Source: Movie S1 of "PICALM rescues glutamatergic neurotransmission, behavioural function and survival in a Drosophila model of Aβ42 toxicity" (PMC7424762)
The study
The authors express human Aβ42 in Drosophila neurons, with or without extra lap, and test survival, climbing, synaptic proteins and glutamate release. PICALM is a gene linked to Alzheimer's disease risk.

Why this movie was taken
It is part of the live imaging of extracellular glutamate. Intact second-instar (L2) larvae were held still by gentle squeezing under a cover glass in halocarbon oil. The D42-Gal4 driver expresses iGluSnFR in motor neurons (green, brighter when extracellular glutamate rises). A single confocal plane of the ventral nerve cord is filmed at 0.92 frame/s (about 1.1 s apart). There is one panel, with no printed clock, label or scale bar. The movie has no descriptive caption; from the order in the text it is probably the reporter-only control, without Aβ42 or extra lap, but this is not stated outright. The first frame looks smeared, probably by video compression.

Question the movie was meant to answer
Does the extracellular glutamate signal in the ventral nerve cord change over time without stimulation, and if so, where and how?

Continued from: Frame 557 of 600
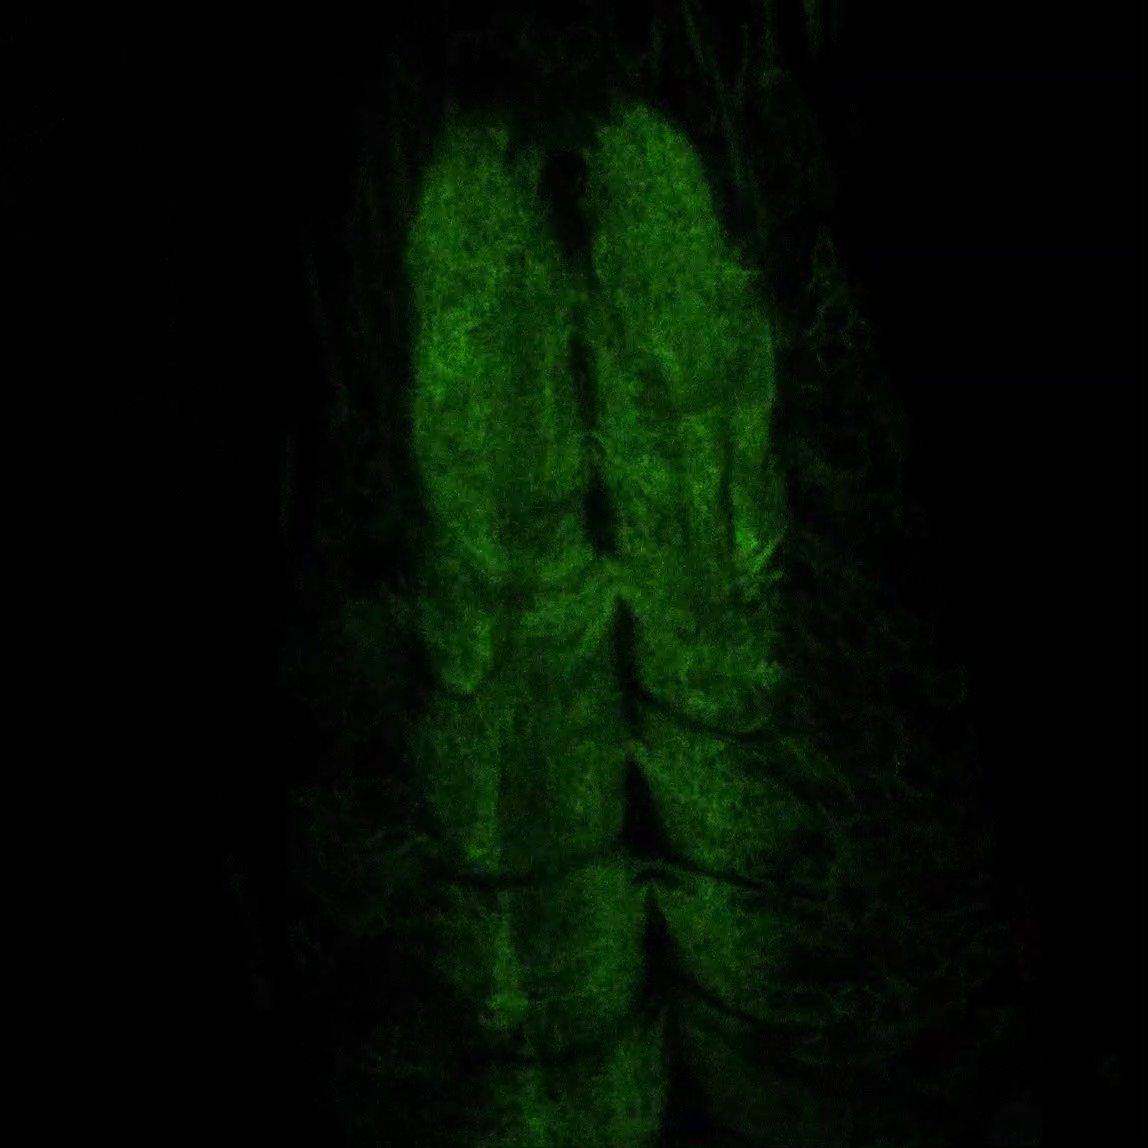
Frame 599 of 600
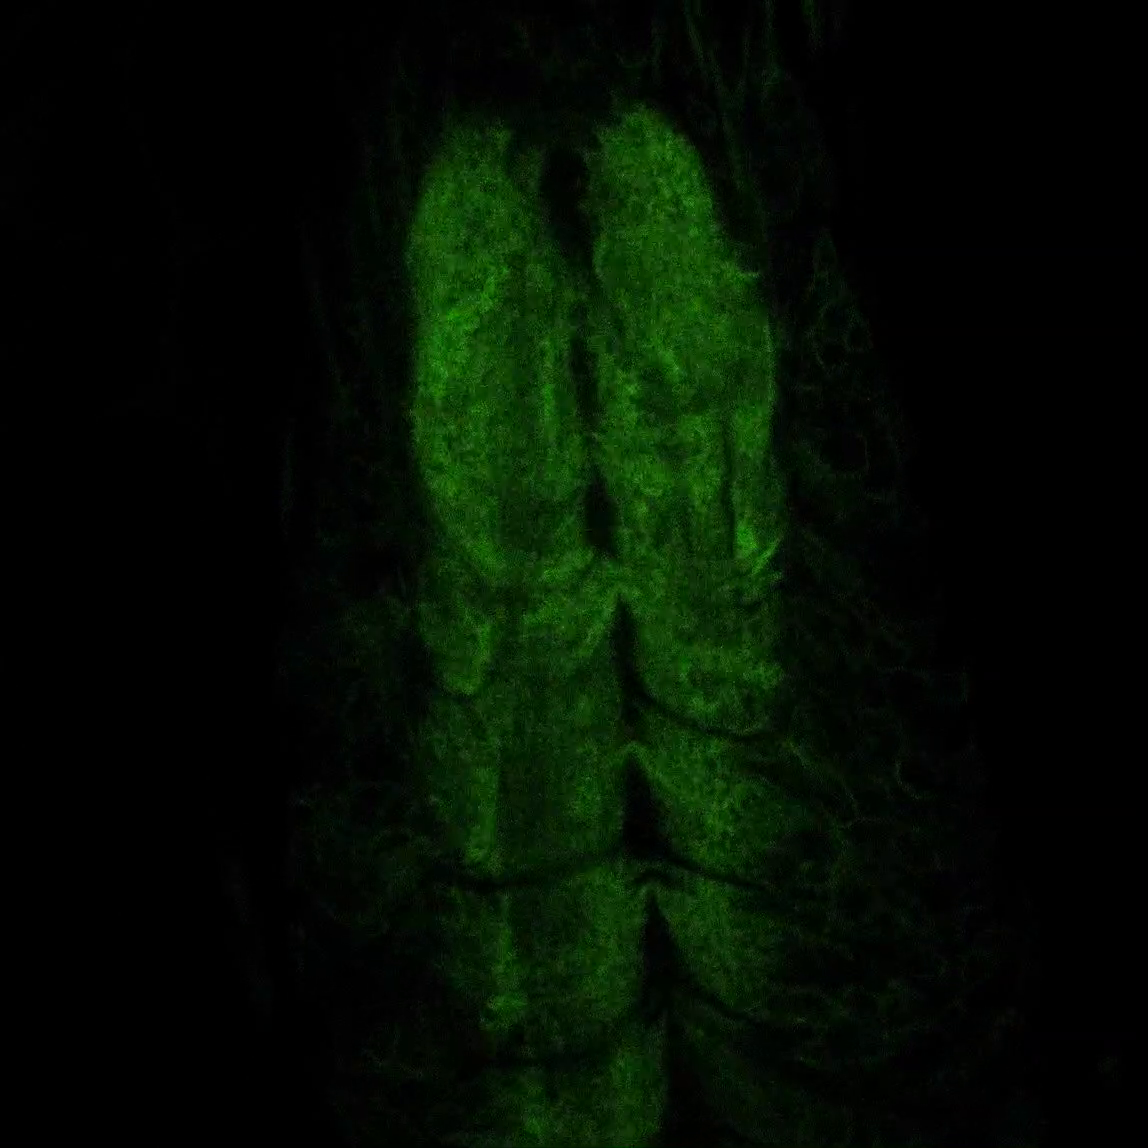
The motor-neuron membranes stay near their resting glutamate signal until about 644 s, when a clear rise begins at the rounded, probably posterior, end. Two patches at one lateral edge light up first, carrying that side up by about 9% locally within 2 s, and the opposite edge follows by 4-5%. Over the next few seconds the strips beside the midline and the neuropil nearer the arch climb, and by the last look the first two segments beyond the arch are up by about 2-3% while the farthest remain at rest. The order repeats that of the earlier wave, so posterior circuits probably recruit left and right together and pass activity forward again. The movie ends with the rise still spreading, so its full extent and clearance are not seen.

The cord hardly moves during the rise, which argues against a shift in position as its cause. Small jolts about 25 s and 13 s earlier brought no rise. Across the recording, glutamate therefore rose spontaneously at the rounded end four times, separated by minutes in which uptake seemed to keep pace with release.

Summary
In the larval ventral nerve cord, interneurons release glutamate into the neuropil, where iGluSnFR on motor-neuron membranes detects it and, as known from other work, glial transporters clear it. The first frames are too smeared to read. For most of the roughly 11 min the motor neurons reported a near-steady signal, consistent with uptake keeping pace with release. Four times, at about 25, 184, 399 and 647 s, both sides of the rounded, probably posterior, end brightened together by a few per cent, in the same lateral patches and strips beside the midline. The first two rises lasted 5-8 s, stayed at that end, and came with a sideways swing and recoil of the whole cord. The third spread past the midline arch to the next two segments over about 8 s and cleared within about 20 s. The fourth had begun to spread the same way when the movie ended. The slow overall dimming, strongest in the far segments on one side, is probably bleaching and depth drift rather than falling glutamate.

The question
Yes: extracellular glutamate at the motor neurons changes without stimulation, in rare events that start at the rounded end on both sides. Frames 366-377 give the best evidence, because the front moves from the tip to the segments beyond the arch while the cord hardly moves sideways; frames 594-599 show the same order. The rises near frames 25 and 170 are less secure because the cord moved, but both began as early as the movement or before it and lit the same arbors as the later, stiller events. Frames 30-168, 180-363 and 386-592 contain no comparable event, so onsets lay about 160, 210 and 250 s apart. Release at single synapses, or changes below about 1%, would be missed. Whether the rounded end is posterior, and so whether the waves run forward, rests only on the fibres beside it. Without a confirmed genotype, the movie says nothing about Aβ42 or lap.

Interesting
The wave took several seconds to cross a few segments. Forward calcium waves in isolated larval cords last about 11 s, while crawling contractions take about 1 s (PMC4637366). Squeezing the larva may slow the pattern by restricting movement and its sensory feedback. Confidence in the direction and slowness is good, in the cause low. Imaging glutamate with motor-neuron calcium in free and held larvae would test it.

Two bursts stayed at the rounded end and two spread past the arch. Isolated cords also show posterior activation without a following wave (PMC4637366), so propagation may fail when the start is weak or inhibited, although the first burst was not much smaller than the third. Confidence is moderate that the difference is real. Faster volumetric imaging with a glutamate-insensitive red membrane marker, then silencing glutamatergic interneurons, would separate weak initiation from depth effects.

The cord swung during the first two bursts, but small lengthwise jolts near frames 308, 507 and 572 brought no glutamate. Motor bursts may pull the cord through body-wall muscle, while gut movement or slippage causes the jolts. I am fairly sure of the pairing, not the cause. Filming muscle and gut alongside, before and after cutting segmental nerves, would tell.

A bright arbor patch persists at one lateral edge near the arch and does not stand out further during the bursts, so it is probably dense dendrite or an obliquely cut nerve root rather than tonic release. A z-stack with a membrane marker, and transporter block, would test this.

